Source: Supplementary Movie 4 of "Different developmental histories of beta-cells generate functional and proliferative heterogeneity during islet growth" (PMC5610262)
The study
The authors trace when beta-cells of the zebrafish primary islet are born, and measure their division and their calcium response to glucose at several ages.

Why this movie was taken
It belongs to a series of live confocal recordings of islets from animals of different ages; from the order in the text this one is most likely 45 days post-fertilization (the file itself does not print the age). The islet, from Tg(ins:GCaMP6s); Tg(ins:mKO2-nls) fish, was dissected out, embedded in fibrin gel and oriented along its anterior-posterior axis; which end is anterior is not marked. Red/orange: nuclei of beta-cells (mKO2). Green: GCaMP6s in beta-cells, brighter when intracellular calcium rises. Single panel. Solutions are added in sequence without washing: 5 mM glucose (basal), 10 mM, 20 mM, then 30 mM KCl, which depolarizes the cells; a label at top left names the condition. Scale bar 30 µm. The frame interval is not given.

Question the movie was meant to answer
Which beta-cells change their calcium under each condition, and how are these cells distributed across the islet?

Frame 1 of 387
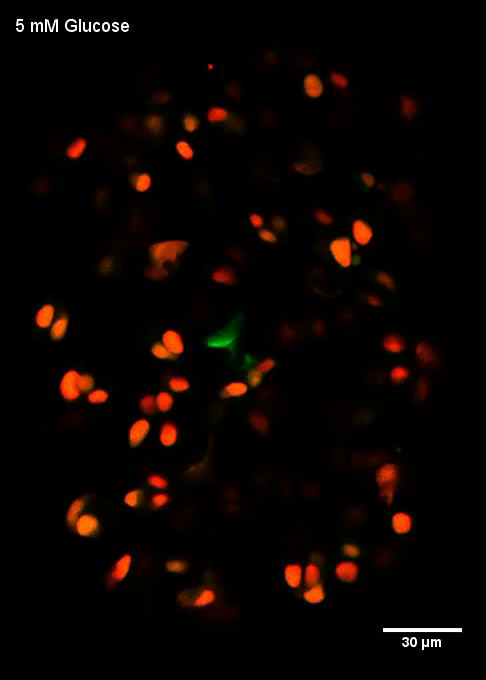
This zebrafish islet is resting in 5 mM glucose, with calcium low in nearly all the beta-cells in this optical plane. Their mKO2-marked nuclei are scattered through the tissue, singly and in small clusters, but the surrounding cytoplasm shows almost no GCaMP6s signal. The exception is an angular cell body near the islet's centre, with a smaller patch beside it; both report high calcium already at basal glucose. A single frame cannot say whether this is a transient, a persistently active beta-cell or a damaged cell leaking calcium after dissection. The unlabelled spaces probably hold other endocrine cells, vessels and beta-cells whose nuclei lie out of plane.

From other work, beta-cells take up glucose and metabolize it, and the rising ATP/ADP ratio closes K-ATP channels. The membrane then depolarizes, voltage-gated calcium channels open, and the incoming calcium triggers insulin release. Gap junctions can spread this activity between neighbours.

Stepping to 10 and then 20 mM glucose tests that whole chain cell by cell. KCl depolarizes the membrane directly, so a cell that answers only KCl has working calcium entry and sensor but fails upstream, in glucose uptake, metabolism or K-ATP closure. The low baseline leaves room to see which cells respond, and where.

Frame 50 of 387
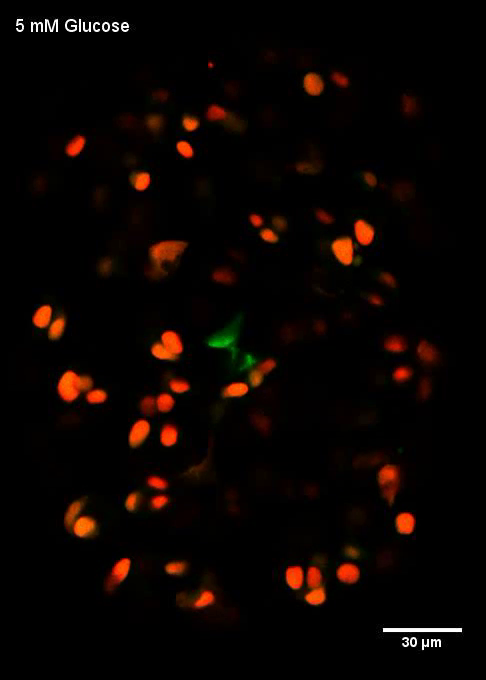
The islet stays at rest in 5 mM glucose apart from one active cell. No other beta-cell in this plane switches on a GCaMP6s signal, and the cytoplasm around nearly all mKO2-marked nuclei remains dim. Most of these cells probably keep enough K-ATP channels open at this glucose level to hold their membranes below the threshold for calcium entry.

The angular central cell oscillates instead of holding one level. Its GCaMP6s rises and falls by up to nearly twofold, peaking near frames 11, 25 and 39, while neighbouring nuclei stay steady, so neither focus nor illumination explains the swings. The patch beside it tends to rise and fall with it and may be part of the same cell. Repeated calcium cycles fit a living beta-cell that is excitable at basal glucose, and make trapped fluorescent material or an inert damaged cell unlikely. No mKO2 nucleus is clearly visible inside it, so its nucleus may lie out of plane.

The other neighbours stay quiet, so its activity is not spreading. From other work, some adult zebrafish beta-cells are likewise active at basal glucose (PMC6546968).

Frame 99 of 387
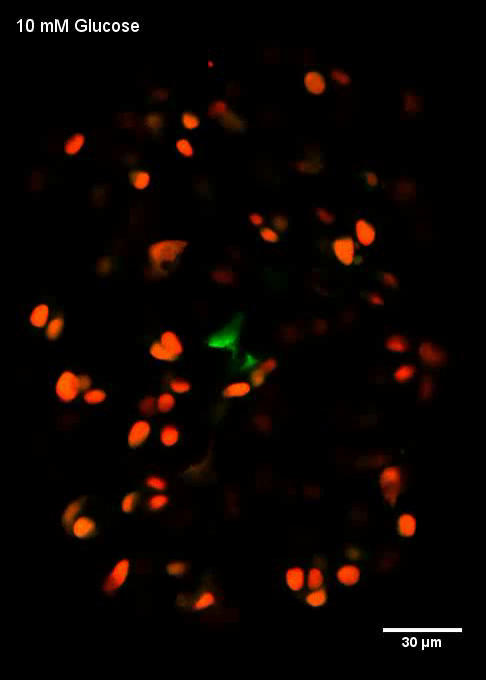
Most beta-cells do not answer 10 mM glucose with a clear calcium rise yet. The solution changed at frame 53, but cytoplasm around nearly all mKO2-marked nuclei stays as dim as at 5 mM. One possible exception is a very faint GCaMP6s haze above and to one side of the central bright cell, seen late in the interval. It is too weak to call a response, but worth following.

Silence here could mean that ATP has not risen enough to close sufficient K-ATP channels, or that glucose is still diffusing through the gel and tissue; without a frame interval I cannot separate threshold from delay.

The angular central cell behaves differently. It sinks to its lowest level so far near frame 85, then more than doubles within about six frames and ends the interval slightly above its earlier peaks. The patch beside it follows closely while nearby nuclei stay steady, so both probably belong to one active cell. This abrupt rise may be the islet's first answer to 10 mM glucose, but one more basal oscillation could look the same until the level is seen to persist.

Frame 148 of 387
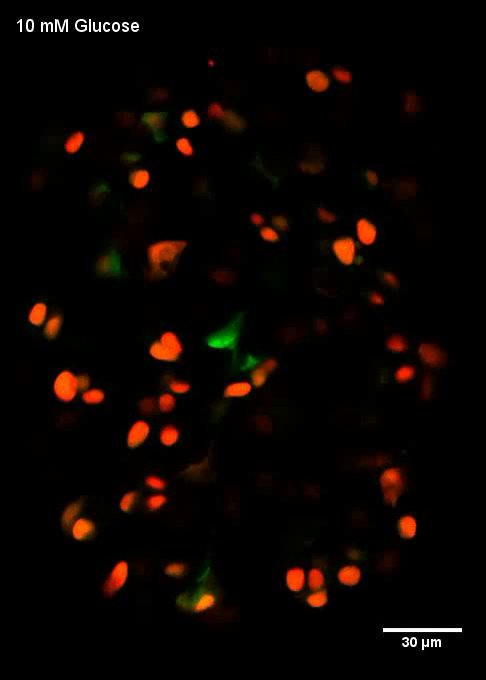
A minority of beta-cells now answer 10 mM glucose, and their calcium oscillates. At one end of the islet a thin process brightens first, then GCaMP6s rises strongly in the cell body around the adjacent mKO2 nucleus near frame 121. That cell fluctuates near its peak and then loses about two thirds of it by the end. A few cells toward the opposite end, on one flank, switch on at about the time of the strong rise or soon after, more weakly; they dip near frame 145, and one of the brightest is already rising again.

In these cells ATP has probably closed enough K-ATP channels to open voltage-gated calcium channels; the repeated falls may reflect channel inactivation, repolarization and calcium clearance. The earlier silence was at least partly delay. Most cells stay dim, including close neighbours of responders, so thresholds probably differ and gap junctions are not recruiting the whole islet.

Several weaker responders have faint nuclei, either because they lie partly out of plane or because they contain less mKO2. The angular central cell holds a level roughly half again above its 5 mM average, so its late rise in the previous interval has lasted and it too probably senses 10 mM glucose. The haze near it has not become a clear response.

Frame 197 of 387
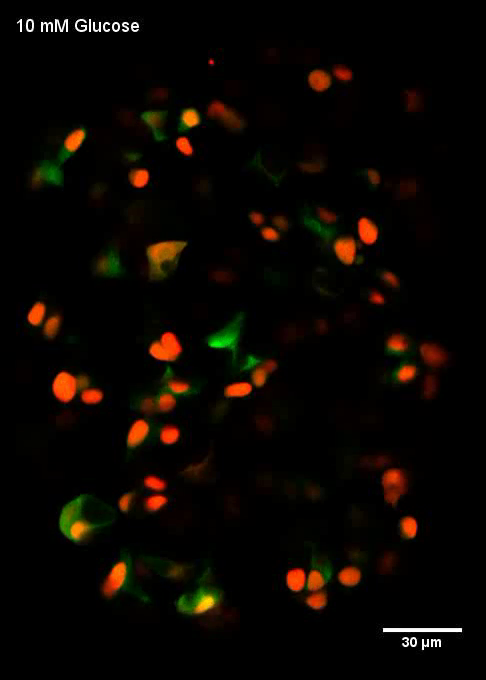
Beta-cells keep joining the response to 10 mM glucose one by one or in small local groups, so thresholds or delays differ from cell to cell. A cell near one end and a process deep in the islet switch on first. A large rounded cell on one flank and cells at the opposite end follow, and a neighbouring pair near the first end rises late, almost together. By now roughly a third of the sites that will be bright in this plane could not have been told from the silent ones by their nuclei: responders include cells with bright and with faint mKO2.

Some recruits, such as the large cell, hold raised GCaMP6s, which suggests sustained calcium entry. Several earlier ones oscillate instead: the strong responder at one end recovers to its former peak near frame 161, halves, and rises again, and the flank cells rise and fall repeatedly. These swings agree weakly between nearby cells and hardly at all between distant ones, which hints at local coupling, although similar local glucose arrival could contribute to shared onset times. No single wave recruits the islet and many cells stay silent.

The large cell's cytoplasm curves around a dark space, perhaps a vacuole or an enclosed unlabelled cell. The angular central cell stays at its raised 10 mM level.

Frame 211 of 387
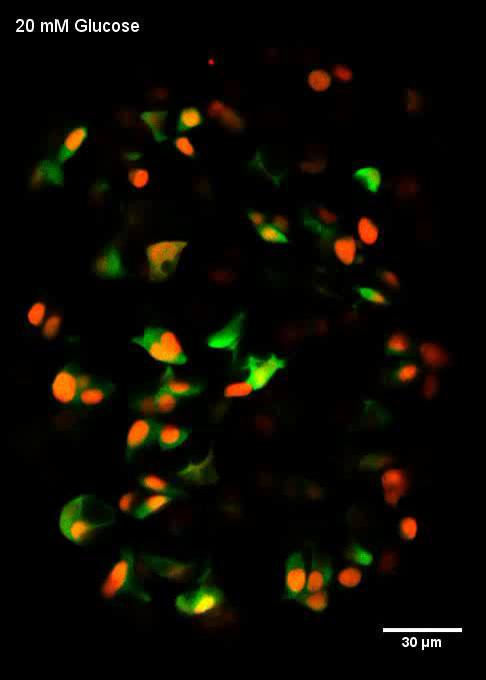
Raising glucose to 20 mM quickly recruits beta-cells that 10 mM had left silent. Two cells on one flank switched on just before the step, so they belong to the 10 mM response, and both keep high GCaMP6s. Soon after the change, a cell in a three-nucleus cluster rises. A strong responder beside the central bright cell follows, then cells around paired nuclei nearby and several toward one end.

This recruitment is much faster than the first response to 10 mM. ATP was probably already raised in these cells, so a little more K-ATP closure took them past threshold, though some may be late 10 mM responders. Small groups rise close together, which fits local coupling or similar thresholds, but no wave crosses the islet.

Earlier responders mostly stay on, while several beta-cells with bright nuclei remain silent. The strong new responder lies over or beside the patch that had fluctuated with the angular body, so the two signals now overlap. The angular cell was already high in 10 mM and adds little at 20 mM, perhaps because its response or the recorded signal is near its ceiling.

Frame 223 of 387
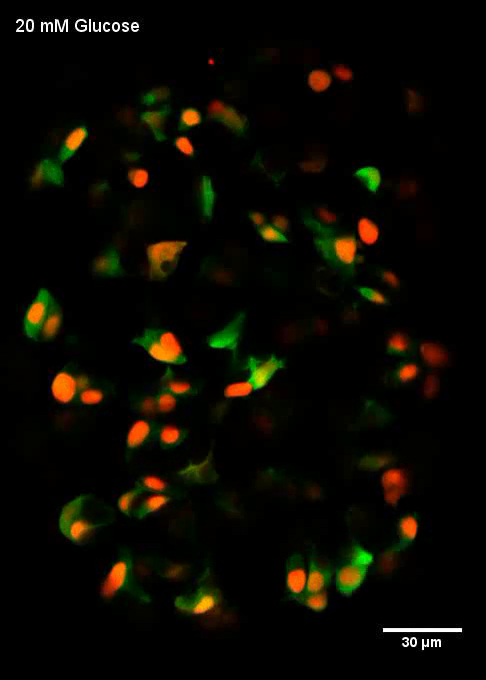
At 20 mM glucose, beta-cells keep joining in quick succession, then most active cells begin to lose calcium together. Two cells near one end rise first, along with a further member of the three-nucleus cluster and a cell with a bright nucleus on one flank. A pair on the opposite flank then goes from dark to high GCaMP6s within one short step. A slender process or thin cell section follows, and finally two separate cells toward the other end switch on.

The pair's shared timing fits gap-junction coupling, or a common threshold. The scattered order of recruitment argues against an islet-wide recruiting wave. Such abrupt rises fit regenerative opening of voltage-gated calcium channels once K-ATP closure crosses threshold.

Average GCaMP6s in the active cells peaks near frame 217 and is down by about a quarter at this frame. The fall reaches cells at both ends, on both flanks and around the paired central nuclei, while mKO2 stays steady, so it is probably a shared calcium change and not focus loss. The cells may have repolarized nearly together, through coupling or a common signal; whether they recover will show if this is an oscillation.

Several bright-nucleus cells I called silent were slower or higher-threshold responders; others, including the isolated pair at one end, remain dark.

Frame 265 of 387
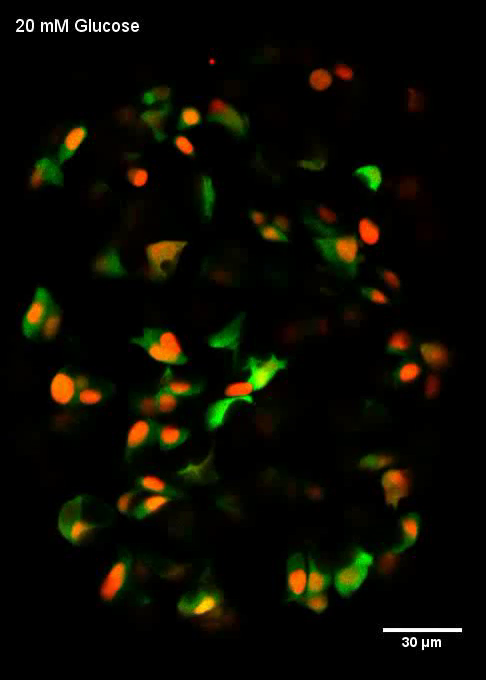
Beta-cells across the islet now oscillate together in 20 mM glucose. Three times, near frames 226, 235 and 250, GCaMP6s falls in most responders at both ends, both flanks and the centre, commonly to about half, then recovers within a few frames. Most cells follow within about a frame of each other, and distant pairs agree almost as well as near ones. The mKO2 nuclei stay steady and a few active cells skip individual dips, so a focus or illumination change is unlikely. These cycles probably reflect shared bursts of depolarization and calcium entry, each ending as the membranes repolarize and calcium is cleared.

Gap junctions could hold the cells in step, as in mammalian islets, but paracrine signals or a common pacemaker could too. Other work disagrees about fish: isolated adult zebrafish islets showed poorly coupled transients (PMC6546968), whereas larval beta-cells in vivo were coupled, partly through nerves (PMC9007585).

The common cycle weakens after the third dip, and late recruitment resumes. Just before the end, a dark cell beside the elongated central nucleus becomes one of the islet's brightest, its process curving along that nucleus. Two cells on one flank and another toward one end rise more weakly at about the same time. They are separated by silent cells, so direct spread between them is unlikely; high-threshold glucose responses fit. A small cell on one flank dims, and the angular central cell begins to decline.

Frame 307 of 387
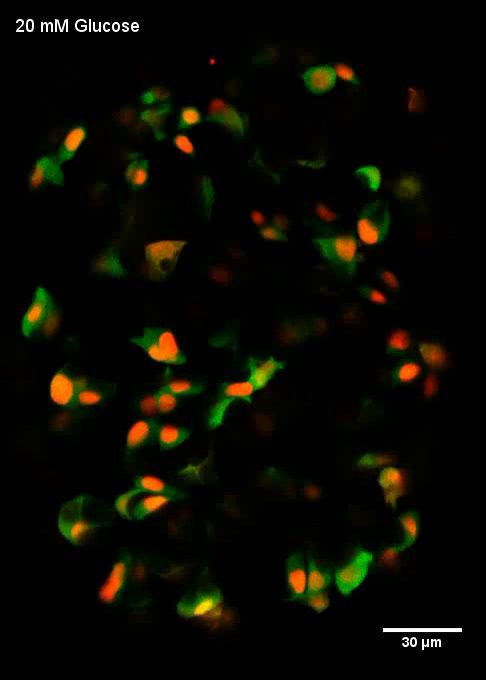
High-threshold beta-cells are still crossing into activity at 20 mM glucose while part of the earlier response, above all in the interior, subsides. The rounded cell of the isolated pair at one end switches on first, its partner much more weakly, together with a bright-nucleus cell inward from one flank and a cell curving beside two active neighbours. A large-nucleus cell on the opposite flank follows, then an out-of-focus cell near it. Their GCaMP6s stays raised, whereas a small cell on that flank flares and falls back, a transient that probably ended with repolarization and calcium clearance.

The strongest loss is in the angular central cell, active since basal glucose: its signal falls to about a quarter of its level at 10 mM. A spindle-shaped cell inward from one flank loses most of its signal too, and the cells flanking the elongated central nucleus begin to decline. Nuclear mKO2 changes little, so calcium entry has probably fallen in these cells. Repolarization, channel inactivation or exhaustion after long activity are possible; the movie does not separate them. So large a fall shows that the angular cell's sensor was not stuck at a damaged or saturated level.

Recruitment stays staggered, and the earlier collective oscillation has largely given way to raised levels with small fluctuations. The isolated pair contains at least one delayed responder.

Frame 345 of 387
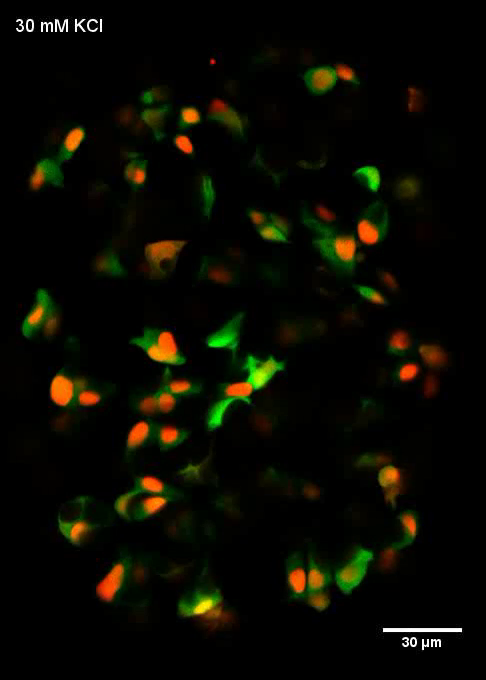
KCl depolarization reopens calcium entry mainly in interior beta-cells whose glucose response had faded. Before the switch at frame 318 the two cells flanking the elongated central nucleus fall further. After it, both roughly double by this frame. The angular central cell gains most, rising more than fourfold to become one of the brightest again, and the spindle-shaped cell inward from one flank and a small flank cell regain signal too.

All of these cells had been strongly active in glucose, so they are not cells blind to glucose. External potassium restores entry, so their voltage-gated channels and sensor still work; the fade in 20 mM was probably repolarization more than irreversible channel inactivation or loss of sensor. The angular body's repeated cycles, fall and recovery mark it as a living, excitable beta-cell, and it gives almost no signal in the mKO2 channel. A few of these cells begin to rise very slightly before the label changes, so some recovery may be spontaneous.

Most other glucose-active cells barely change or ease slightly, perhaps because they were already depolarized, and one large flank cell dims. I find no clearly measurable cell that first switches on in KCl, although weak signals around a few deep nuclei strengthen. The bright-nucleus clusters on the flanks have only faint rims of GCaMP6s, which had already appeared in glucose, and KCl does not brighten them clearly.

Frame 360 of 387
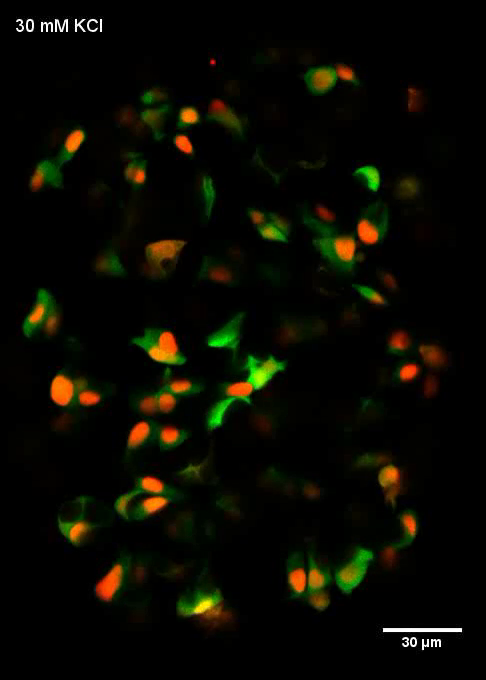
The islet holds a plateau in 30 mM KCl: no further beta-cell clearly switches on, and none clearly switches off. The interior cells around the elongated central nucleus and the spindle-shaped cell near them keep high GCaMP6s; across the plane the signal eases by only a few percent. Sustained calcium fits a membrane that high external potassium holds depolarized. Some voltage-gated channels probably inactivate, while the remaining entry balances pumping and buffering.

The glucose-active peripheral cells also stay raised and steady. No sign of the shared oscillation seen in 20 mM glucose returns, as expected if potassium clamps the membranes and stops their cycles of repolarization, although that rhythm had already faded before KCl. The bright-nucleus clusters on the flanks keep only faint rims of GCaMP6s. They had answered glucose weakly, so limited sensor or an oblique optical section through thin cytoplasm are likelier explanations than a complete lack of excitability. The angular cell stays high and eases slightly.

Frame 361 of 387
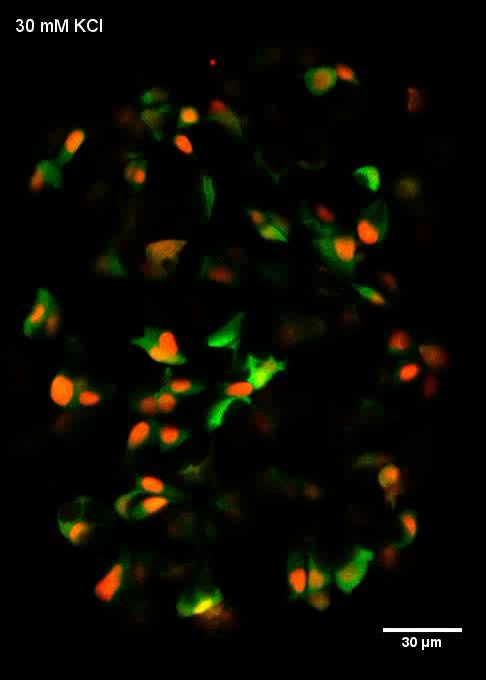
The beta-cells did not visibly change over this single frame step in 30 mM KCl. The interior cells flanking the elongated central nucleus, the angular cell and the spindle-shaped cell near them keep the same high GCaMP6s. The glucose-active peripheral cells hold their levels, and the bright-nucleus clusters on the flanks keep only faint rims.

This fits the depolarized plateau already described, with calcium entry probably still balancing clearance, but one step is too short to reveal slow channel inactivation or late recruitment.

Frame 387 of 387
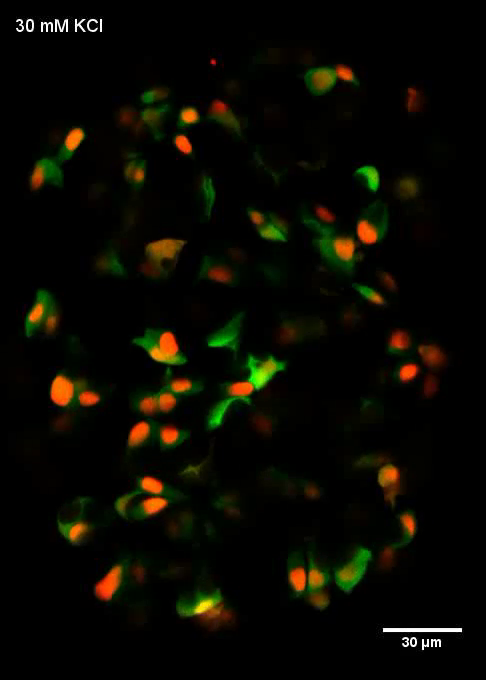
The islet ends the recording on the same depolarized plateau in 30 mM KCl. No further beta-cell clearly switches on, and none drops back to baseline. GCaMP6s eases by about a tenth across the plane since frame 360, in the angular and flanking interior cells as well as the periphery. Slow inactivation of calcium channels could cause this, though sensor bleaching or slow tissue movement may contribute. Calcium entry through the remaining channels probably still nearly balances clearance.

The bright-nucleus clusters on the flanks keep faint rims of GCaMP6s to the end. Since these cells answered glucose weakly and KCl adds little, their dimness cannot be read as a failure of glucose metabolism; low sensor or thin cytoplasm in this plane may hide their calcium.

Across this plane, glucose responders appeared in scattered cells and small groups over a wide range of delays or thresholds, then oscillated together for a time at 20 mM. KCl mainly restored interior cells that had responded to glucose and faded. That fits beta-cells that differ in how readily they start and how long they sustain activity, although solution access may also matter, and the retained glucose prevents a clean split between glucose and KCl responses.

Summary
Beta-cells convert glucose into calcium entry: metabolism raises ATP, K-ATP channels close, the membrane depolarizes and voltage-gated calcium channels open. That chain is known from other work; the movie reports only its calcium output. Times are frame numbers, because the interval is unknown. In 5 mM glucose (frames 1-52) nearly all beta-cells rest, but one angular central cell already oscillates. At 10 mM (from 53) that cell rises near frame 87; a minority of others join by 148 and more by 197, several of them oscillating. At 20 mM (from 203) recruitment accelerates, and by 223 responders occupy both ends, both flanks and the centre. Most then dip and recover together three times, near 226, 235 and 250. Late cells join through 307 while some interior cells fade. KCl (from 318) restores those faded cells, changes most others little and is followed by a slowly easing plateau to 387. The islet thus recruits its cells individually, yet active cells can run in step.

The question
The movie answers this largely for this plane. Of about 75 distinguishable sites that became bright, one was active at 5 mM, about 30 more rose in 10 mM and about 44 in 20 mM; sites are not exact cell counts, and delayed responses blur the boundary between glucose steps. None that I could measure clearly rose first in KCl, although a few deep, faint signals strengthened. Glucose responders are scattered, many peripheral but many central, with later or weaker cells among them. The cells that KCl raises most are interior and had been strongly active in glucose, so KCl here shows restored entry and not a separate glucose-blind group. Bright-nucleus clusters on the flanks show only faint rims, which appeared in glucose. Bias along the anterior-posterior axis cannot be named, because the ends are unmarked and only one plane is seen. Unwashed solutions and uneven penetration also limit assignment to a condition.

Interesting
1. Responders oscillate together across the islet at 20 mM (226-250), commonly falling by about half while mKO2 stays steady; distant pairs agree almost as well as near ones. Gap junctions, paracrine signals or a common pacemaker could do this. Isolated adult zebrafish islets were reported to be poorly coupled (PMC6546968), whereas larval beta-cells in vivo were coupled (PMC9007585). The pattern is fairly certain, the cause is not. Gap-junction blockade and faster volumetric imaging, with an inert reference excited by the same light as GCaMP6s, would test it.

2. The central angular cell cycles at 5 mM, runs higher at 10 mM, falls to about a quarter of that level at 20 mM (307) and recovers in KCl (345). It is very likely a living, excitable beta-cell with a low glucose threshold, its nucleus out of plane; whether it leads others is unknown. Silencing it, or recording its voltage, would test that and show why it fades.

3. Some responders gain GCaMP6s signal over the nucleus, as in a cell at one end by 345. This could be nuclear calcium with sensor inside the nucleus, sometimes linked to stressed cells, or cytoplasm overlapping in depth. Confidence is low. Z-stacks and a nucleus-targeted calcium sensor would decide.

